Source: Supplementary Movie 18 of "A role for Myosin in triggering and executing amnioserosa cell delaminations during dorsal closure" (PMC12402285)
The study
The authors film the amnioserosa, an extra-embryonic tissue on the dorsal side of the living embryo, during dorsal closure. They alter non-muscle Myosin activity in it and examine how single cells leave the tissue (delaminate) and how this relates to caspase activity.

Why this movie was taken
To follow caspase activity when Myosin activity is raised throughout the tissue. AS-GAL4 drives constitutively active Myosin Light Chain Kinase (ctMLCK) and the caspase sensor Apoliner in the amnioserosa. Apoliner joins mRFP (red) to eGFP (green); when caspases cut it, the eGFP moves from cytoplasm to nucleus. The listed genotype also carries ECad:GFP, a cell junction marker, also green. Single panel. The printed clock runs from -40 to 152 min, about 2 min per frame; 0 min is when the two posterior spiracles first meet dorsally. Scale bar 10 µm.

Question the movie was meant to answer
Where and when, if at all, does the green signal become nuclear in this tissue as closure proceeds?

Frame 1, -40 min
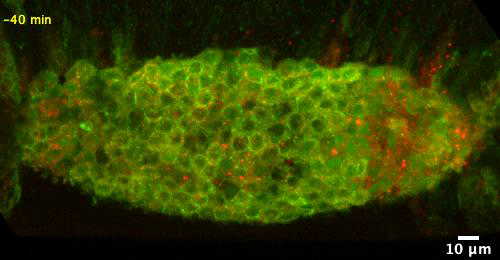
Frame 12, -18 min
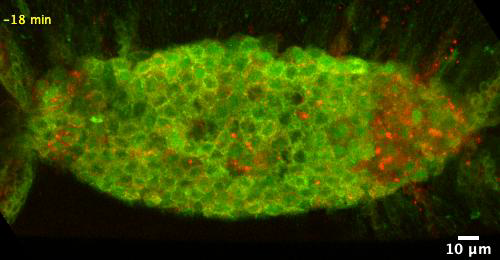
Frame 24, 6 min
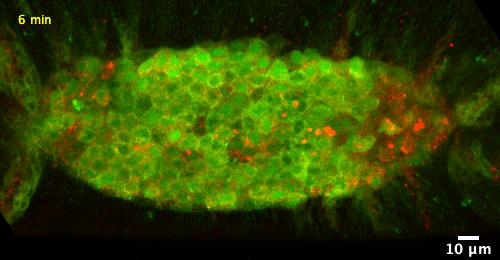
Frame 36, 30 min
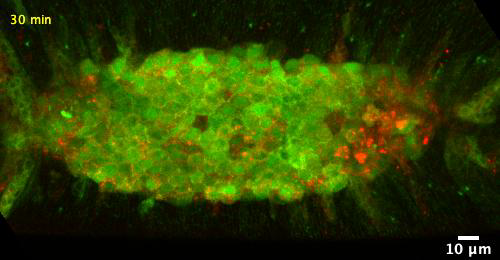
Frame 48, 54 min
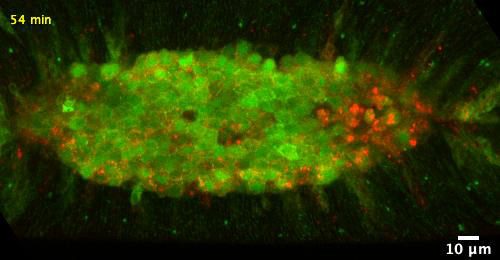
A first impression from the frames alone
Caspase sensor cleavage starts at one lateral margin, before spiracle contact. Seen: eGFP fills nuclei first along one lateral margin from about -28 min, while mRFP keeps leaving those nuclei dark. The rest of the sheet follows patchily and reaches about half of the resolved nuclei by 8 min. The notes put the rise in the study's Apoliner embryo without ctMLCK mainly after 0 min. Established: peripheral amnioserosa cells touch the epidermal actin cable and are mechanically distinct from central cells. Inference: raised Myosin may bring activation forward, and contact with the epidermis may bias where it starts. The one-sided lead is unexplained; uneven ctMLCK or sensor levels, or embryo tilt, could contribute.

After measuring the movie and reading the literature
Caspase sensor fires early when Myosin is high
In one fly embryo with extra Myosin activity in the amnioserosa, the caspase sensor switches on early in many cells, as the authors already report, but the claim that it begins along one side edge is not supported before spiracle contact and is confounded by the tilt of that embryo.

The test that would decide the headline, depth-corrected stacks from several ctMLCK embryos, cannot be run on these files. What follows is one ctMLCK embryo against one control and one MbsN300 embryo.

Apoliner frees eGFP into the nucleus when caspases cut it, while mRFP stays outside. I found nuclei as dark red holes, so detection did not depend on green, and compared green inside with green around. Green fills nuclei early while the red holes remain. Filled nuclei number 7/166 at -40 min, 22/176 at -20, 54/183 at 0 and 76/179 at 20 min. Control counts at -20, 0 and 20 min are 1/111, 2/109 and 6/103; MbsN300 counts are 6/145, 12/141 and 23/112, so the measure does detect later activation. Shrinking these movies to the small ctMLCK nuclear size hardly changes them. The ctMLCK baseline is somewhat high already, so the rise is safer than the absolute gap.

A start along one margin is not supported. At -20 min the upper two rows have 6/45 filled nuclei and the middle 15/87; at -16 min, 10/43 and 16/87. Bootstrap intervals for the difference include zero before contact. What differs is the lower edge, which lags (1/44, then 3/50). The embryo appears rolled: the epidermis below is almost invisible at -40 min and reaches near the upper brightness only around 8 min or later. The lower outline is then probably a horizon of more central cells, not the leading row; that step is inference. Bright cells appear at this edge from -16 min.

Three results go against a pure viewing effect. Upper exceeds lower at most cut-offs before contact. Upper exceeds middle after 6 min (24/45 vs 25/81 at 8 min). A weak top bias in the nuclear ratio appears late. An edge effect after contact is therefore possible, but the lower edge (13/49 at 8 min) does not share it and in the control margins do not lead.

A few intensely green edge cells probably prompted the reading. The authors marked such cells: Fig. 6D and D' carry arrows on the edges above and below. Their text reports premature Apoliner activation in ctMLCK embryos, n = 6, and proposes that raised Myosin induces low caspase activity. No order or side is described. The S7 image, which shows single channels of this experiment, could not be opened. A review I opened notes that peripheral amnioserosa cells contract first, which makes an edge effect plausible but does not test it.

The early activation is thus already published from this movie; the one-sided lead is most simply explained by viewing angle and a few bright cells.

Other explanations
(1) True bias to cells contacting the epidermis under high Myosin, about 15%. For: bright cells on both visible edges, Fig. 6 arrows on edge cells above and below, upper exceeds middle after 6 min (24/45 vs 25/81 at 8 min). Against: no clear lead before 0 min, lower edge is not ahead (13/49 at 8 min), depends on cut-off, one embryo. Untested: contact or cable mechanics.
(2) True left-right asymmetry in caspase or ctMLCK/sensor level, about 5%. For: upper exceeds lower repeatedly; upper inner band is brighter from frame 1 (144 vs 117 green, 94 vs 79 red). Against: both channels are brighter, so imaging depth or sensor level suffices, and the lower edge is turned away.
(3) Whole rise is projection, haze or bleaching artefact, about 5%. For: maximum projection of a curved tissue, lossy video, raised baseline at -40. Against: red ratio stays about 0.6, only 0.2% of nuclei touch saturation, size-matched controls stay low.

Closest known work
PMC12402285 (source, opened): the same premature Apoliner activation under ctMLCK from this same movie, arrows on edge cells of both sides; differs only in not stating an order or side. Left as new: at most an unproven excess in edge cells. PMC9574642 (opened, passages): review stating that peripheral amnioserosa cells start contracting before central ones; the passages I read give no caspase order. PMC7132776 (opened; no match for caspase, Apoliner or MLCK): abdominal larval cells, contractility. PMC3997421 and PMC3174941 (not opened, openings only): amnioserosa contractility, no caspase mapping mentioned there.

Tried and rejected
Raw band intensity: mixes expression, depth and tilt; not used for timing. Bright-blob detector: rejected, it fires on junction rings at -40 min and in the control, so its edge excess (upper and lower) is not evidence. Single-frame upper-lower rank tests: p = 0.002 at -32 and 0.001 at -24 but 0.95 at -28 and 0.77 at -20, unstable. Dorsoventral gradient: Spearman about -0.02 up to 6 min, -0.08 at 8-18 and -0.16 at 20-30 min, so a late top bias exists. Opening the S7 image failed.

